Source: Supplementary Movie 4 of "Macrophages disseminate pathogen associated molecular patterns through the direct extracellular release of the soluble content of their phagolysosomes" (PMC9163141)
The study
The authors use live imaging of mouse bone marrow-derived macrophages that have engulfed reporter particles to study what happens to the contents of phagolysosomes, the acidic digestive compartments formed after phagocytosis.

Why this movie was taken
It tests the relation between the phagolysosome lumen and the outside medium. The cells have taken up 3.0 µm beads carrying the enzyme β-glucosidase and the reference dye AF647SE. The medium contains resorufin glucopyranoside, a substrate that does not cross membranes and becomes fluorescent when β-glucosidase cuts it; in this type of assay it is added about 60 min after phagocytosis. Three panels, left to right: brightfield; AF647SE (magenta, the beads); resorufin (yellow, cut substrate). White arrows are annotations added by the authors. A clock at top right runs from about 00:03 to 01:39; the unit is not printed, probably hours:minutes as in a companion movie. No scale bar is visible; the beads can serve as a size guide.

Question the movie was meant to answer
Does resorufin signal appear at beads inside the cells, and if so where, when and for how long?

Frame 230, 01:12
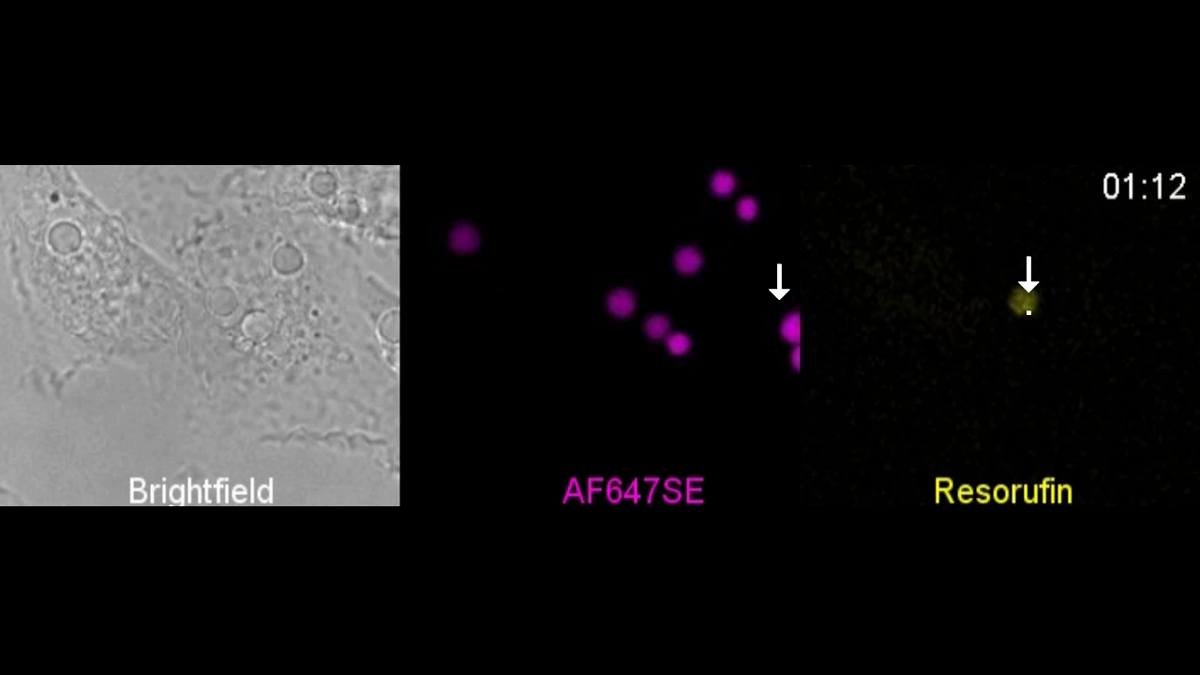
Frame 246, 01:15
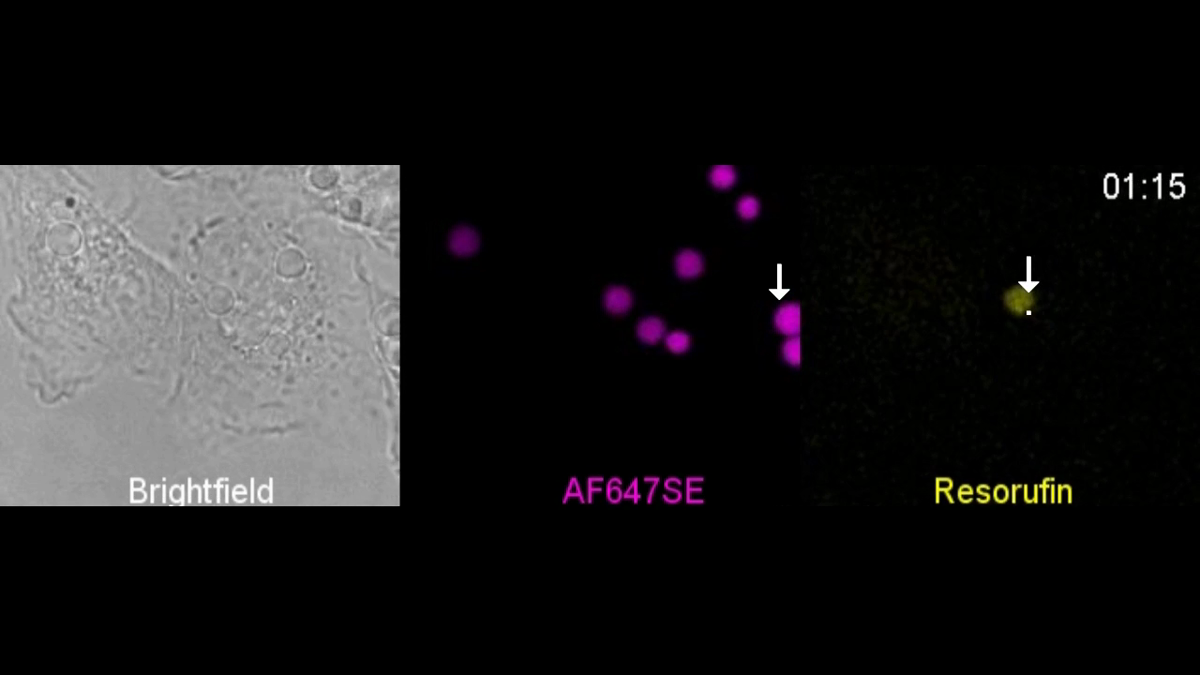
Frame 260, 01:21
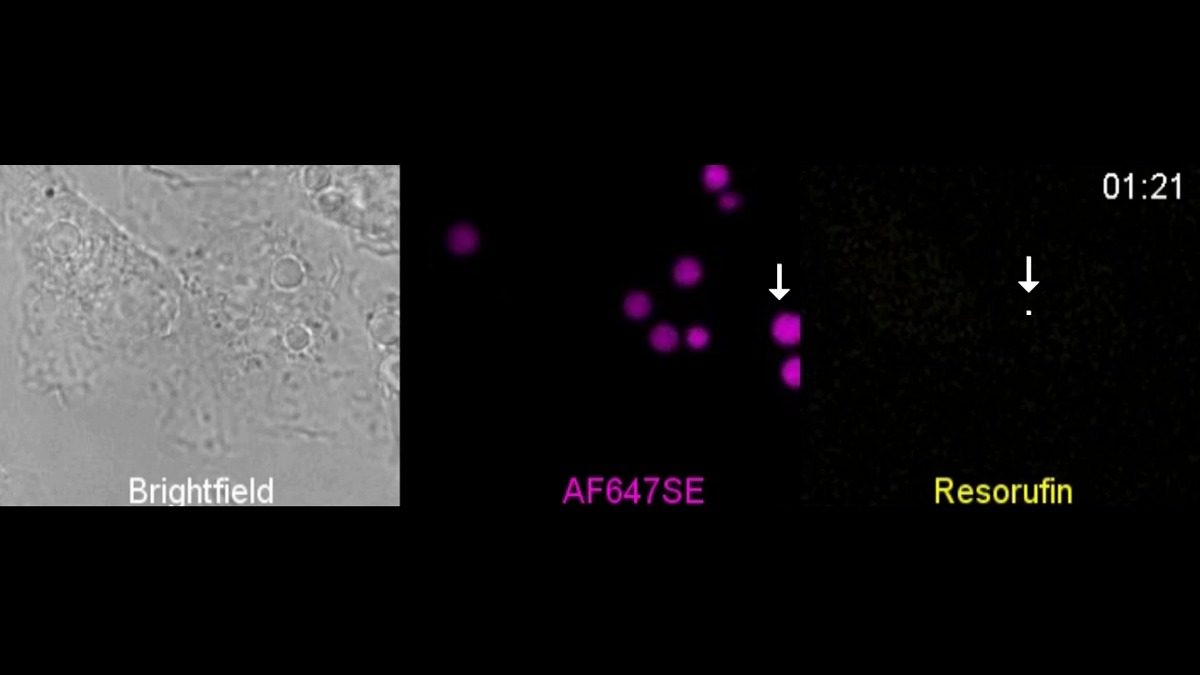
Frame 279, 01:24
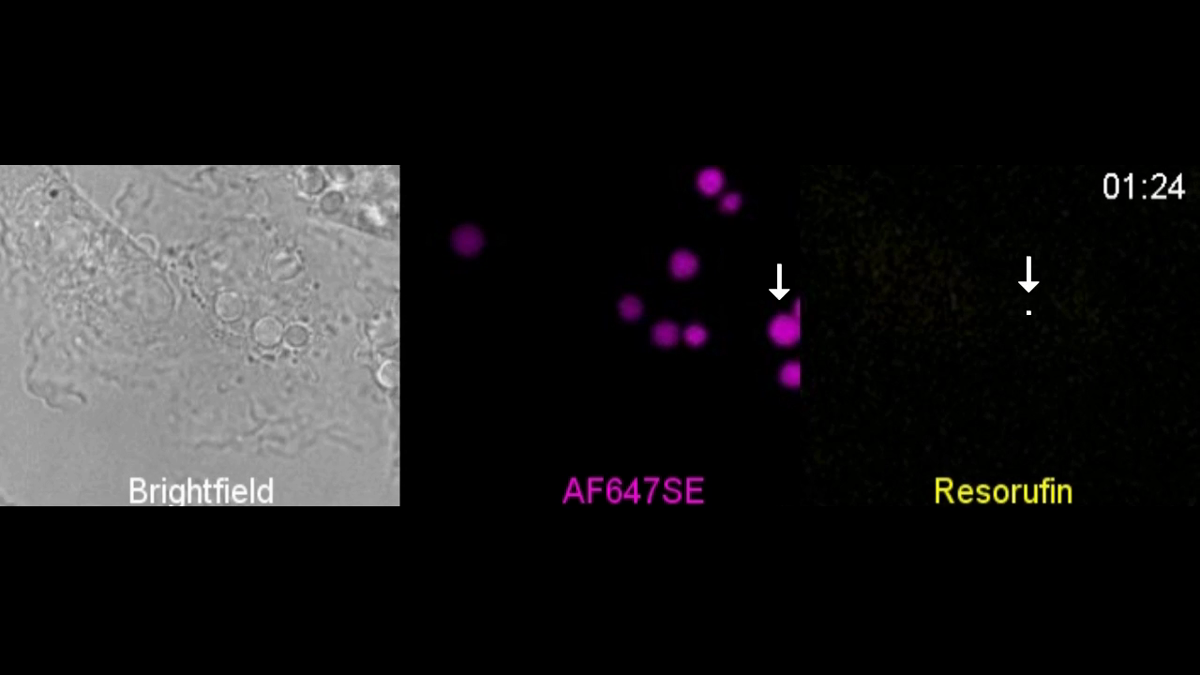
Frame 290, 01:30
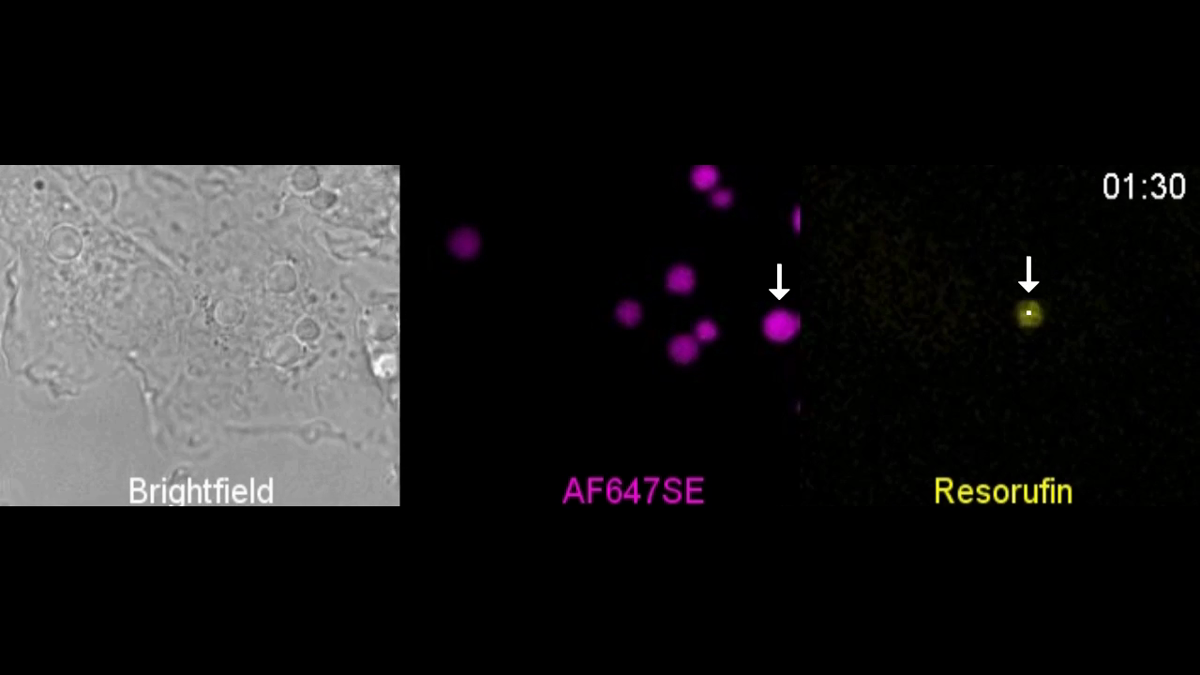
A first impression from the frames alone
Product persists for several time points, then disappears within one: the pulse may report a continuing supply rather than a sealed lumen. Frames: resorufin is already strong at its first appearance, stays near one level for two and three time points, then falls to trace or nothing within one step. Known: resorufin is reported to be membrane-permeant. Inference: a sealed compartment holding a fixed amount of permeant product should fade gradually, whereas a plateau followed by collapse fits supply balancing loss. The opposite of the simplest reading is therefore possible: the bright phase may mark a narrow, lasting connection or repeated vesicle delivery, and the dark step may mark closure followed by leak. Flushing through a second opening, or re-acidification, would give the same trace at this sampling. The order of opening and closing is thus not fixed by this movie.

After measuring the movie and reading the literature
Phagolysosome dye pulses sometimes hold, then drop abruptly
In one macrophage, one enzyme bead inside a digestive compartment lit up twice for two or three images and went dark within one three-minute step each time; the cause is untested, other beads often faded instead, and the paper already plots this pulse shape.

The needed tests come first: washing out substrate during a pulse, a pH dye and an impermeant tracer on the same bead, and a resorufin leak rate. None exists in these files, so the cause of the pulse shape is untested.

What is seen is solid but narrow. The enzyme on the bead makes fluorescent resorufin only where it meets substrate. On one bead in one cell, 2 of 2 pulses hold and then vanish within one 3-min step: 78, 85, then 1; and 89, 101, 81, then 4, against a random-position SD near 1. Only 10 distinct images cover this. Neighbouring beads stay dark, and the reference dye does not follow the falls. In the second pulse a fixed load leaking at one rate is rejected: it loses 20% in one interval and about 95% in the next. The first pulse has no internal decline to test.

The shape is not general. Among pulses of at least three points with both ends seen, 4 of 9 hold until the last bright image and 5 of 9 fade first (1 of 1 in Movie 4, 1 of 2 in Movie 6, 2 of 6 in Movie 5). Movie 5 was tracked crudely.

Does the bright phase mean continuing supply? In Movie 6, 2 of 4 main pulses brighten again after a dip while the reference is steady, which suggests fresh product; 2 of 4 do not. The early rises in Movie 4 could equally be a sealed lumen finishing its substrate. Supplementary Fig. 3a shows dextran gone before resorufin is brightest. The main rival is a sealed lumen whose product dims as acid returns. The paper reports re-acidification within minutes, and one CFSE flash in Movie 1 lasts one image; but in Movie 3, 4 of 4 beads did not regain red signal at the next image (possible bleed-through). Movie 3 also shows soluble product lost within one image in 3 of 4 beads, so a flush is possible, though re-opening should admit substrate. Vesicle delivery was only partly answered in review. No rise in cell background followed a pulse.

The paper already holds most of this. Fig. 3g plots three level points and a one-step fall, with a reference drop at the same step; Fig. 3e draws cleavage while open; the Discussion has fission ending the event. So continuing communication is close to the authors' own reading, not its opposite. What remains is a caution: pulse length and shape do not fix the order of opening and closing. Supplementary Fig. 4 was read only as a legend.

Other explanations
1) Brief opening, sealed retention, then re-acidification that dims resorufin and speeds escape: about 33%. For: re-acidification within minutes is reported; a CFSE flash in Movie 1 lasts one image, 1 of 1, by eye. Against: re-brightening in 2 of 4 Movie 6 pulses; in Movie 3, 4 of 4 beads that lost DQ product do not regain red pH signal in the next image, 2 recover over many images and 2 not at all, though DQ bleed-through may confuse this. That resorufin dims in acid is background knowledge; no source was found.
2) Repeated delivery by endocytic vesicles: about 12%. Raised in peer review; answered by flashes within minutes of adding substrate, which weakens but does not exclude it.
3) Sealed retention, then flushing through a second opening: about 6%. Movie 3 shows fast emptying is possible; but re-opening should admit substrate and brighten the bead (inference).
4) Focus, display or other artefact: about 4%. AF647 argues against it here.
5) One fixed leak rate from a fixed load: rejected for 1 of 2 Movie 4 pulses; the fading pulses elsewhere were not fitted.

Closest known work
Nearest: PMC9163141 (source, opened in passages and figures): same assay, same pulse shape in Fig. 3g, bright phase treated as opening. Left as new: only the argument that one pulse rejects a single fixed leak, plus a count of pulse shapes across movies (4 of 9 hold). PMC4882035 (opened in passages): resorufin-based lysosomal substrates in living cells; no pulses, and no leak value in the passages read. PMC4169479 (search opening only): Weibel-Palade cargo after transient fusion; different organelle, no enzyme reporter. PMC5404929, PMC8631473 (search openings only): flickering, resealing fusion pores in other systems.

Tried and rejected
A first bead measurement was contaminated by label text and replaced. Focus loss and bead swap rejected. No jump in cell background after a pulse: left-cell background climbs smoothly, 0.7 to 4.8, so leak into the cell was not detected. Movie 10 could not give finer timing. Movie 3 pH comparison is not clean. Searches gave no usable resorufin permeability or pKa. A general plateau-and-collapse rule is dropped: 5 of 9 longer pulses fade first.

